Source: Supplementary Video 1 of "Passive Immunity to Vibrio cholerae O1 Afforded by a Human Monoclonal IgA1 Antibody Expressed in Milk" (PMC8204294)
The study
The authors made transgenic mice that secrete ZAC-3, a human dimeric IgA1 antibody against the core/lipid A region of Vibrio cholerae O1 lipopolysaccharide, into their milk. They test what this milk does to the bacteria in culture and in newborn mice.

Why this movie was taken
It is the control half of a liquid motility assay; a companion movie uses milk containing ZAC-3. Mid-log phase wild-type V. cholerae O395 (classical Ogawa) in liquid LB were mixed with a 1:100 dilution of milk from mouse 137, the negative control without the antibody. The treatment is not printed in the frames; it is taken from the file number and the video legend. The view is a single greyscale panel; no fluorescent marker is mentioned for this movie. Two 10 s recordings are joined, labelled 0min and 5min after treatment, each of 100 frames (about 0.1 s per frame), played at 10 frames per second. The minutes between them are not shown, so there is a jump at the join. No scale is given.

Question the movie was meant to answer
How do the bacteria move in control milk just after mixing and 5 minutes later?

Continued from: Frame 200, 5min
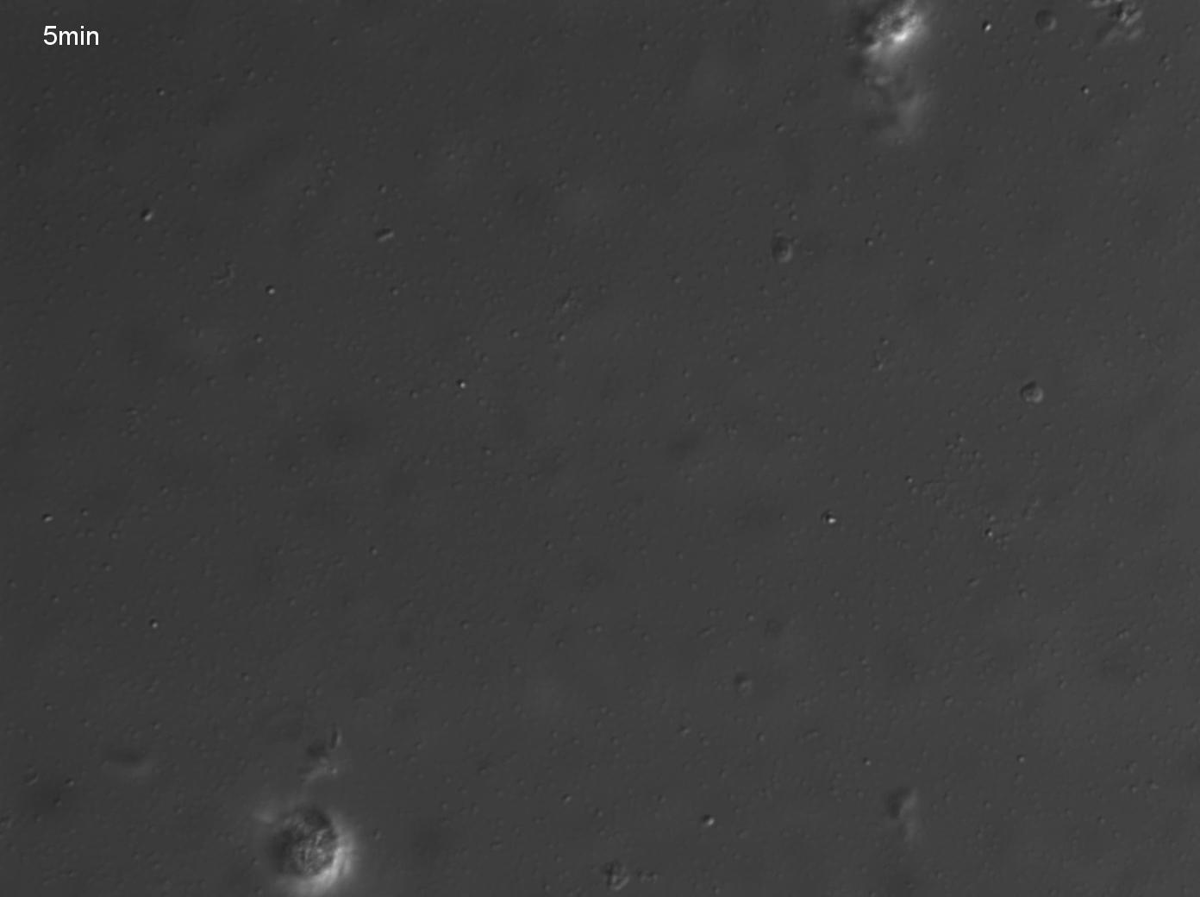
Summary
*V. cholerae* swims with one polar, sheathed flagellum turned, from other work, by a sodium-driven motor. Throughout the 10 s at 0 min, many dispersed vibrios swim at about 20 body lengths per second along unrelated straight or curved paths, and one rod and arc spin in place, probably near the glass. Other rods drift and tumble passively. A brief surge, probably of liquid, carries these cells, then dies away while swimmers continue. No clumps form.

At 5 min, in the same field, free cells are scarce. Many of the visible rods only reorient or drift, but lone vibrios still cross the view at about 20 body lengths per second, some with sharp turns, and one curves past a small cluster and swims away. Two large granular masses and several small clusters persist. The upper mass pivots about its bright end, the lower one creeps and rearranges its granules, and small clusters travel and tumble. Slender rod-sized ridges suggest joined vibrios, some probably still turning flagella. A small bundle near the lower mass separates partly, then falls back, so release is unproven. Clump assembly happened, if at all, in the unrecorded gap.

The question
The movie answers it largely. Just after mixing, the bacteria swim freely as single cells. Five minutes later free swimmers are roughly tenfold fewer, but those that remain keep their speed, so control milk does not stop the motors. In the companion movie with ZAC-3 milk, no fast swimmer appears at either time and the rods sit almost still, mostly singly or in twos and threes, which fits reports that ZAC-3 IgG nearly arrests motility within minutes in liquid (PMC5749738). Arrest is therefore the difference between the milks here. The clumps in control milk remain unexplained: milk solids, ordinary mouse antibodies or local settling could produce them, and with one field filmed, depletion or focal depth could account for part of the missing swimmers.

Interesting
1. Small clusters travel and flip on courses that differ from nearby rods, while single cells swim past them. Trapped vibrios may keep powered motors, so clumping could limit spread without switching motility off. Moderately sure; currents are the alternative. Compare a motor-deficient mutant, with tracer beads to measure flow.

2. The large masses may contain more than bacteria. Casein, fat or a shed milk cell could serve as a core for vibrios, and the lower mass's round outline leaves this open. Low confidence. Image labelled bacteria with casein, lipid and DNA stains, and include milk without bacteria and bacteria without milk.

3. The upper mass swings about a fixed end, and the small bundle stays near the lower mass, suggesting anchors or flexible links made of cells, matrix or entangled flagella. The pivot is fairly clear; the links are a guess. Test aflagellate and matrix-deficient strains, stain for matrix, and film the missing minutes in three dimensions.

